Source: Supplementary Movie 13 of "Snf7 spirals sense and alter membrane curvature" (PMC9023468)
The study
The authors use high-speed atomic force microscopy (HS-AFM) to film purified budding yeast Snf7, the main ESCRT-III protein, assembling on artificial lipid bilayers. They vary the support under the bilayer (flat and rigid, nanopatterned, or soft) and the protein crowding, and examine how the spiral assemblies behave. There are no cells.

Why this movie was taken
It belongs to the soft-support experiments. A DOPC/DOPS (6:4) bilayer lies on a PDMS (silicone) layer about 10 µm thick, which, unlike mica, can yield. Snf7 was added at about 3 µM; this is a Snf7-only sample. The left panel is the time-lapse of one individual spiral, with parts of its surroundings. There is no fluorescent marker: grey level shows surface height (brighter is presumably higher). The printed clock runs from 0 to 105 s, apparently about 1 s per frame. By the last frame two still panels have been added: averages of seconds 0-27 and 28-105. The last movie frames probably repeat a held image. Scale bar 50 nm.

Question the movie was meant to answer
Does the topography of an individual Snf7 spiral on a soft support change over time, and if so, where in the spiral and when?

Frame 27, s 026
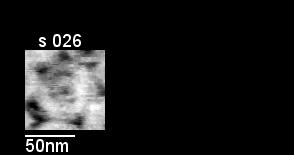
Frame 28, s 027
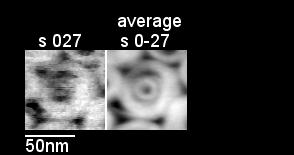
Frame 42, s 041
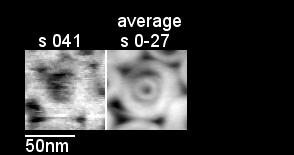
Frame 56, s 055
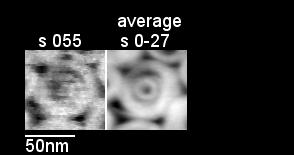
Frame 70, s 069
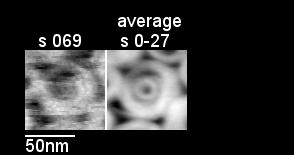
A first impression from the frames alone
Interior regains height for seconds without regaining its ring: height and order are separate. Seen: from about 45 to 54 s the interior is near its early average level in most scans but forms an off-centre shallow saucer with no ring. At 61 s it stands almost level with the rim for one scan, then falls again. Inference: this argues against simple permanent loss of the inner turns and suggests at least three states (flat and ordered, raised and disordered, lowered). The inner filament may have detached, broken or changed its lateral contacts at 27 s, and the membrane or filament may then move up and down. Scan noise increases in this period, so the single 61 s scan is weak.

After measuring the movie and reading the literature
Collapsed spiral centre rises again without its ring
In one Snf7 protein spiral on a soft surface, the collapsed middle regained about half to two-thirds of its lost height for some ten seconds, lopsidedly and without re-forming its inner ring; the source paper already plots this height bump.

First, what could not be tested. No complete neighbouring spiral is in view, so the cleanest check for a feedback or grey-scale effect cannot be run, and height alone cannot say whether filament, membrane or silicone moves. The window test is also mixed: 45-54 s is exceptional with three of four references using 3-s blocks (p=0.015-0.044), not with the right rim (0.15), and mostly not with 5-s blocks.

Snf7 spirals on soft silicone can lose their inner ring abruptly, leaving a hollow. In this one spiral the interior then rises again. The core is 49 grey units below its surroundings before collapse, 84 below just after, 62 below at 45-54 s, and about 80 below again later. Between 46 and 66% of the lost height returns. Between 0 and 8 of the 10 scans reach the early range, depending on the reference, and scans 47 and 49 s are low. The rise is lopsided: the east returns to near its early level, the west does not.

The ring does not return: 0 of 78 later scans reach the early range of ring contrast. Nine raised scans averaged give 1.7, against 34-44 for nine-scan early averages, and re-alignment reveals no hidden ring. Nearby fragments do not move with the core. The 61 s scan is a single event.

So height and order separate here, and simple sinking is not the whole story. Three discrete states are not supported; two clusters, ordered-early and disordered-late, fit as well or better. Breakage or detachment is untested.

Movies 14 and 15 rise partway later without a ring, but 0 of 92 and 0 of 212 scans reach the flat range, and Movie 15 loses contrast meanwhile. Movies 16 and 17 gave no such episode: 2 of 4, weakly.

The paper largely has this. Figure 8a shows the 45 s image, read in the text as a corkscrew stretch; Figure 8c plots the bump at about 52 s with the diameter still wide. The text passes over the bump and describes continuous decrease to a stable state. Supplementary Figure 7 shows these plots come from 360-fold averaging, which hides the lopsidedness. The simulation paper opened reports buckling but no such rebound in the passages read.

Best explanation: a displaced, attached stretch of filament or its membrane (about 55%); main rival, fluctuation of one disordered state (about 30%). What is left as new is small: a one-sided shape and a correction to one sentence.

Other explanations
1. One disordered collapsed state fluctuating in height, 45-54 s being its high stretch (about 30%). For: late heights are best fitted by one component with all four references, except none prefers two (BIC 649-684 for one, 658-698 for two); in height-plus-ring space two clusters beat three with all four (annulus 1816.1 vs 1816.4 and left 1787.4 vs 1789.9 are near ties); autocorrelation within 44-61 s is about 0. Against: window tests are below 0.05 with 3-s blocks for three of four references, and the raised shape is one-sided.
2. Tip, feedback, flattening or grey-scale effect (about 10%). For: outer grey SD falls from 56 to 50, lower-left hole gets shallower by 16 grey levels, bottom rim falls at 61 s; the paper's pipeline subtracts each frame's median. Against: the rise is there relative to same-row rims, and nearby sites do not follow the core. A full neighbouring spiral is not in view, so the reader's main refuting test cannot be run.
3. Hidden ring blurred or shifted (under 3%): averaging and re-alignment find none, while early scans give one.
4. Broken inner turn, then new Snf7 filling the hole (a few per cent): not excluded here. Movie 16's reversibility argues against degradation, but in a different spiral.

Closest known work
PMC9023468 (opened), the source and nearest: same spiral, same height bump with widened diameter in 8c, same 45 s frame. Left over: the one-sided shape, the explicit no-ring measurement, and the mismatch with 'continuous height decrease'.
PMC6806514 (passages opened): simulated flat spirals buckle when filament tilt changes, filaments staying coiled; no raised-disordered rebound in the passages read.
PMC9612822, PMC7260177, PMC4073282, PMC11919738 (titles and openings only, not opened): ESCRT-III remodelling, CHMP4B on membranes, conical spirals, Vipp1 spirals; no seconds-scale rebound mentioned there. Five of ten searches used; the 2015 loaded-spring paper did not come up and was not read.

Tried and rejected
- First order score (correlation with early pattern) stayed at 0.69 after collapse because it included the permanent dark groove; replaced by ring contrast.
- Right-rim reference: highest window is 80-89 s and all window tests with 3-s or 5-s blocks fail (p=0.15, 0.24); an earlier shuffle on a near-identical right-rim trace gave p=0.07. Late drift of about 2 px may contribute, not proven.
- 5-s blocks: only the left reference stays below 0.05.
- Left-rim reference: 0 of 10 scans reach the early height.
- Three states: not favoured by BIC with any reference, near ties with two.
- Hidden ring: not found, early controls positive.
- Row-to-row switching within a scan: 8.1 vs 7.0 early, too small to claim.
- 61 s as a state: one scan.
- Full neighbouring spirals as control: not in view; only fragments tested.
- A check failed on an import.

